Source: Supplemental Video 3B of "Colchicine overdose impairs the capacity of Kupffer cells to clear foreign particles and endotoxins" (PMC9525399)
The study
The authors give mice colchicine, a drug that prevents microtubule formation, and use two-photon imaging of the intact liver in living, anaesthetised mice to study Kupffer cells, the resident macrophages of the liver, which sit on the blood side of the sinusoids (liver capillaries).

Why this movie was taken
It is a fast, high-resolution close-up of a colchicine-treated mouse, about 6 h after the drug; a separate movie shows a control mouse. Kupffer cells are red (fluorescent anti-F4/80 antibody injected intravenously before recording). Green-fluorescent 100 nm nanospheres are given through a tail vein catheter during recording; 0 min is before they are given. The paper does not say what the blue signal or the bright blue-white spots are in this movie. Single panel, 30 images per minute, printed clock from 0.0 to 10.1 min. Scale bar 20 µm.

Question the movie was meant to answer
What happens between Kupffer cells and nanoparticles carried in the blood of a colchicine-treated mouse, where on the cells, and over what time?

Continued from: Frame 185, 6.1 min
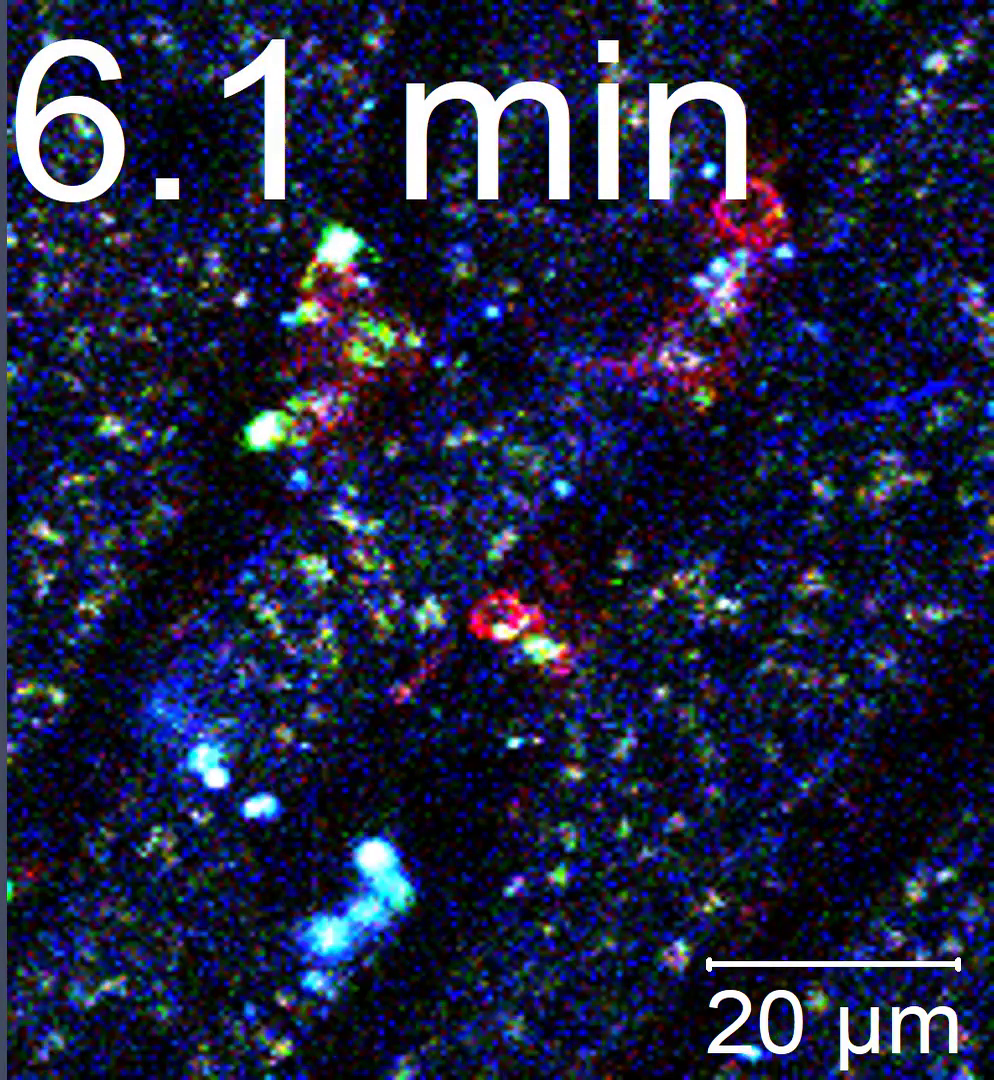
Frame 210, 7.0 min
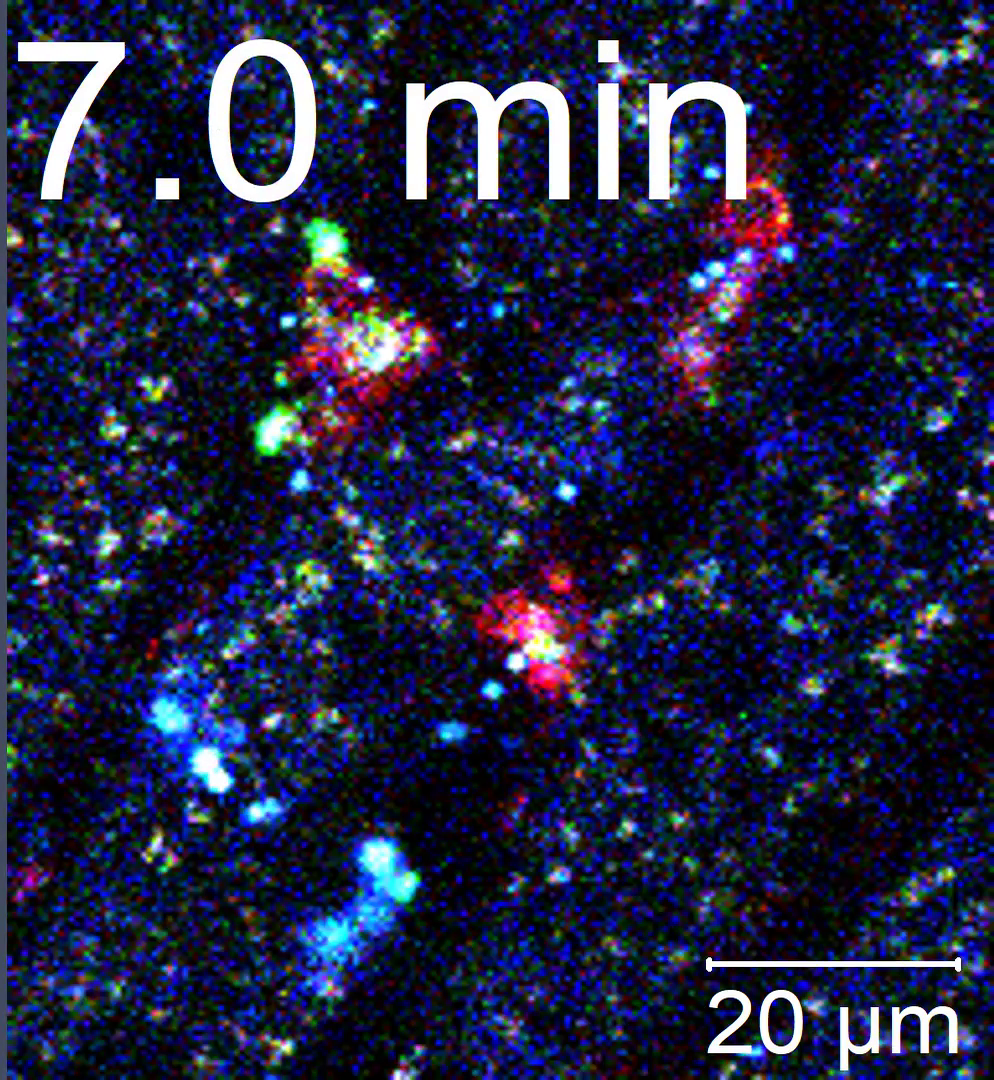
The broad Kupffer cell keeps its two firm nanosphere clumps at the ends of its outline, neither gained nor lost: the older deposit has now held for over 6 min and the first-caught clump for about 5 min. A streak about 15 µm long passes beside the ring-like cell at 6.3 min, and a brief signal appears at the edge of the field at 6.6–6.7 min, so some material still circulates, but none settles on the broad cell.

The changes in this cell's apparent filling are mostly not uptake. Its main lobe switches between sparse nanosphere-tinted granules and a fuller, mixed-signal lobe within seconds. The elongated cell changes in step and the small cell largely does, so the tissue is probably moving between two optical planes.

The tinted granules recur whenever that plane returns, and their nanosphere signal stays about twice the pre-arrival level relative to the rest of their signal, which older autofluorescence does not explain. They are probably a small amount of bound or internalised spheres. The ring-like cell also begins to show a thin nanosphere-tinted crescent along one edge at about 6.9–7.0 min. The small cell's deposit stays within or against F4/80-positive membrane in both planes, consistent with firm attachment or shallow engulfment. No clump visibly travels inward.

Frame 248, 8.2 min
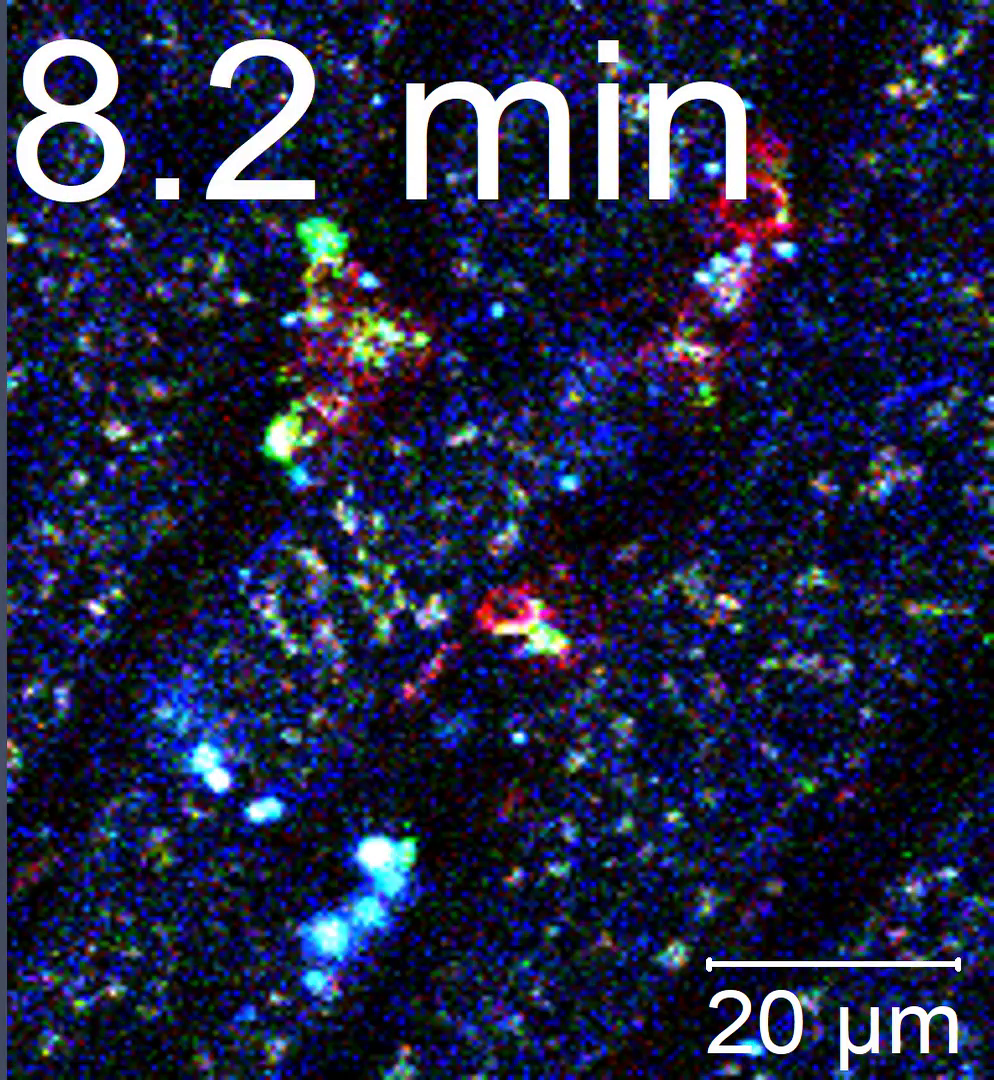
The broad Kupffer cell still holds its two nanosphere clumps at the edge without drawing them in: the older deposit has lasted about 7.5 min and the first-caught clump just over 6 min. Neither clearly grows, and no large aggregate passes, so the blood here is probably delivering few spheres by now.

Small granules with nanosphere-channel signal lie between one clump and the cell body at 7.2 min and again at 8.0–8.2 min, while others outline a dark centre in the main lobe, possibly the nucleus or a vacuole. They return with the same plane and do not advance stepwise from the clump. Their nanosphere signal has levelled off at about twice the pre-arrival level relative to the rest of their signal, so they fit limited uptake or spheres spread over the surface, not continuing transport.

The ring-like cell now carries a clear nanosphere-tinted crescent along one edge, stronger than before 6.8 min, so this cell too has probably gained some spheres, although a plane change could have revealed them. The small spot about 2 µm across at the elongated cell's lower tip also persists. The small cell's deposit remains against a ring-like F4/80-positive lobe, and its thin process is visible again at 8.2 min. Prolonged surface holding with little entry still fits impaired internalisation, without proving that colchicine causes it.

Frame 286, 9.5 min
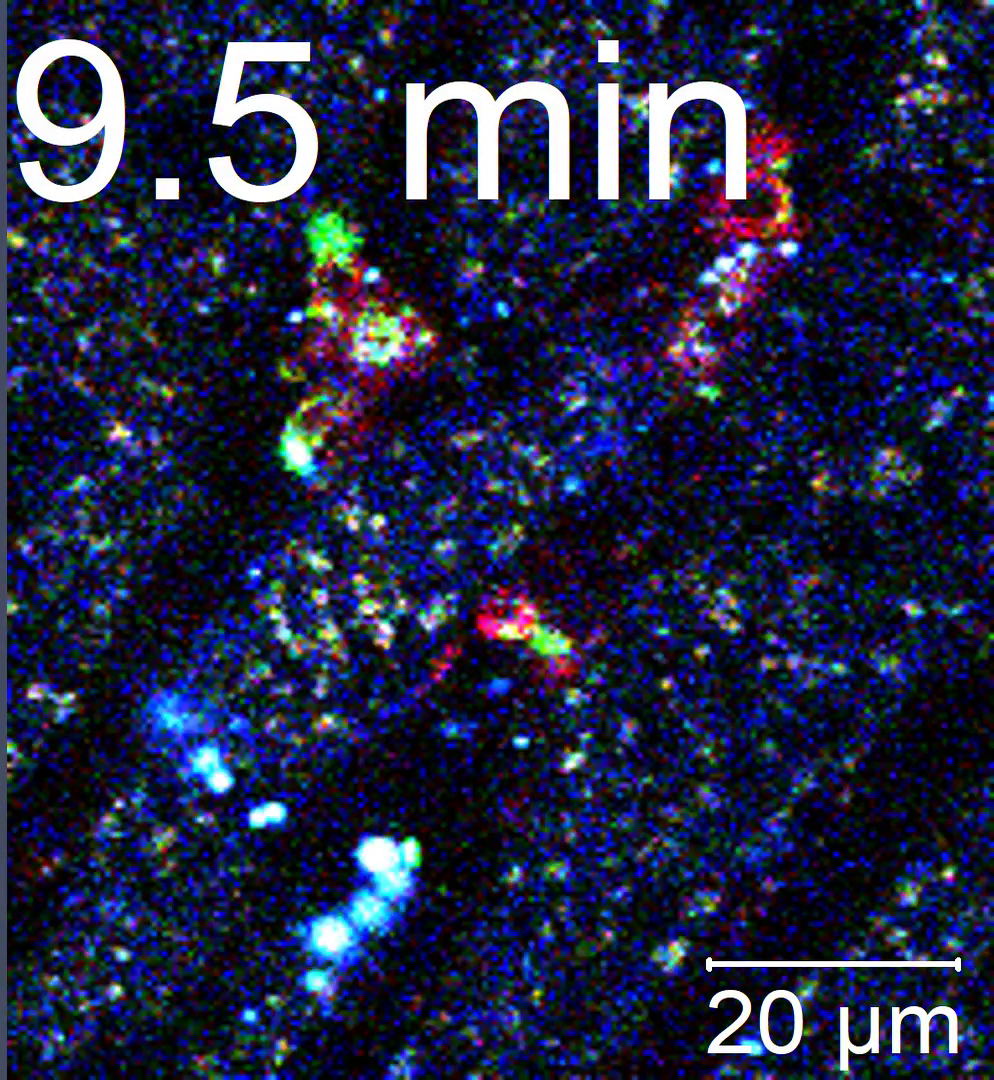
The broad Kupffer cell ends another minute with its two nanosphere clumps still outside its main body, the older deposit after nearly 9 min and the first-caught clump after about 7.5 min. The older deposit moves again, about 2 µm around the lower lobe's edge by 9.0 min, and its outline becomes crescent-shaped. A thin tail 3–4 µm long hangs from it at 8.3, 8.5 and 8.7 min, in one focal plane. It is probably a tether of loosely bound spheres trailing in the flow, since a passing streak would not return to the same place.

Granules around the main lobe's dark centre stay visible throughout, as does a curved strand of mixed signal joining the same deposit to the cell. The strand could be membrane wrapping around spheres, but it does not shorten or carry the deposit inward. The granules hold the nanosphere signal they had gained earlier without a further rise.

The small cell's deposit overlaps F4/80 in most frames and separates from it when another plane comes into view, as at 9.5 min. That fits a deposit pressed against or shallowly within the membrane, seen at different depths. A small nanosphere-channel spot beside the chain persists without F4/80, much as since 0.5 min, perhaps held by endothelium.

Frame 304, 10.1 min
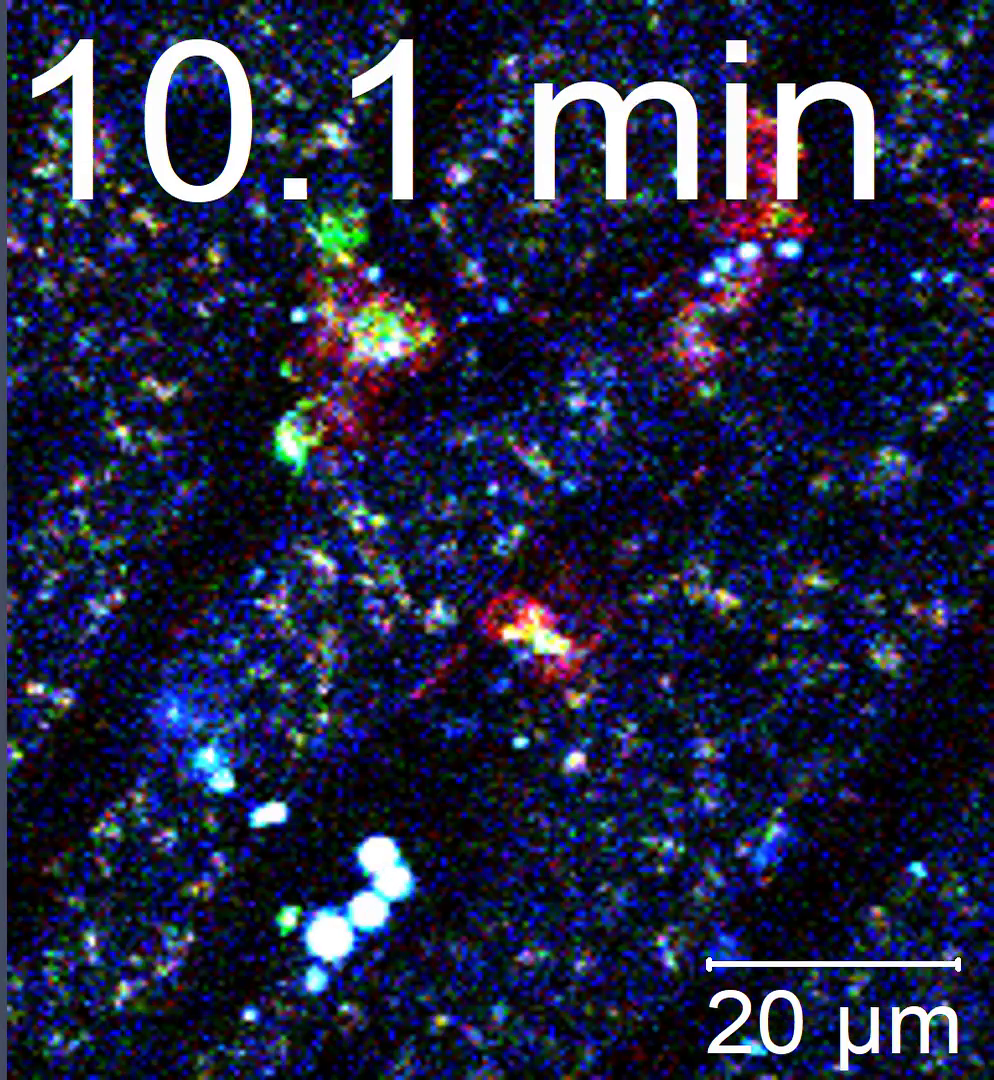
The broad Kupffer cell reaches the end of the recording with both nanosphere clumps still outside its main body, the older deposit after about 9.5 min and the first-caught clump after just over 8 min. The main lobe alternates between granular and fuller F4/80-rich views as one clump dims and recovers, so tissue motion explains this better than uptake. The strand joining the other clump to the cell fades at 10.0 min and partly returns, without drawing it inward, while the short tail on that clump reappears.

The small cell's deposit overlaps F4/80 in most frames to the end, so shallow engulfment is possible, though firm surface attachment would look the same.

The spot beside the chain shifts by 1–2 µm at 10.0 min and is gone by 10.1, when a similar one lies about 11 µm away across the chain. If it is the same spot, it has let go after holding beside the chain for most of the recording, so the attachment was long-lived but weak.

Overall, selective, durable binding survives colchicine, while bulk inward transport is not seen. The broad cell's main lobe ends with about twice its pre-arrival nanosphere signal relative to its other signal, so limited uptake or spread over the surface is likely.

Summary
Kupffer cells sit in the sinusoids and bind circulating particles by surface receptors. Normally they engulf them and move them inward along microtubules; in cultured macrophages, dynein carries large phagosomes toward the nucleus (PMC5719076). Here, about 6 h after colchicine, the first nanospheres arrive at about 0.5 min. They come intermittently, mostly until 3.5 min with streaks to 6.3 min, often as cohesive masses up to 30 µm or more long, and most slide past. The broad cell holds one clump from 0.6 min and another, on an F4/80-positive arm, from 1.9 min, both to 10.1 min. The first slides about 2 µm from a notch to a lobe tip at 2.3–2.6 min, unbroken from frame to frame, and shifts again after 8 min, always along the margin. Other clumps cross the main lobe and leave within half a minute. The small cell keeps one deposit from the first pass. The elongated cell (from 4.7 min) and the ring-like cell (from about 7 min) show small late gains.

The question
Mostly answered. Nanospheres bind Kupffer cell margins within seconds, and selected clumps stay for minutes (0.7, 2.7, 6.1 and 10.1 min), but their bulk never moves inward. A smaller part does join the cells: the broad cell's main lobe roughly doubles its nanosphere signal relative to its other signal, while hepatocyte autofluorescence is flat, so focus or old granules do not explain it. Whether this lies inside or on the surface is unresolved.

In the control movie, long cells (about 30 and 57 µm, against 10–18 µm here) catch aggregates from about 0.6 min, keep them, and fill with signal along most of their length. Average gain over the F4/80-positive areas is about three times that seen here, if both movies are displayed alike. Colchicine therefore goes with weaker capture and much less filling. One movie per condition, single planes and few cells cannot separate impaired capture, impaired internalisation and a difference in dose delivered.

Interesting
1. Nanospheres circulate as deformable clumps, here and in the control, so clumping does not need colchicine. They may be bound to each other, platelets or plasma protein, or be poorly dispersed at injection. I am fairly sure they are aggregates, not of the cause. Platelet and red-cell labels, plus sizing the spheres in mouse plasma, would test this.

2. Clumps differ greatly in dwell time on the same cell, from seconds to over nine minutes, and some slide or roll first. Receptor density or local shear could set this. The difference is clear, the cause a guess. Scavenger-receptor blockade and measured blood flow would separate them.

3. F4/80 signal falls by about a third over ten minutes in both this movie and the control, while the same channel over hepatocytes is steady. Bleaching, antibody internalisation or loss from the surface could do this; it is not particular to colchicine. Imaging at long intervals, with a second membrane marker and a pH-sensitive sphere dye, would distinguish these and reveal uptake.

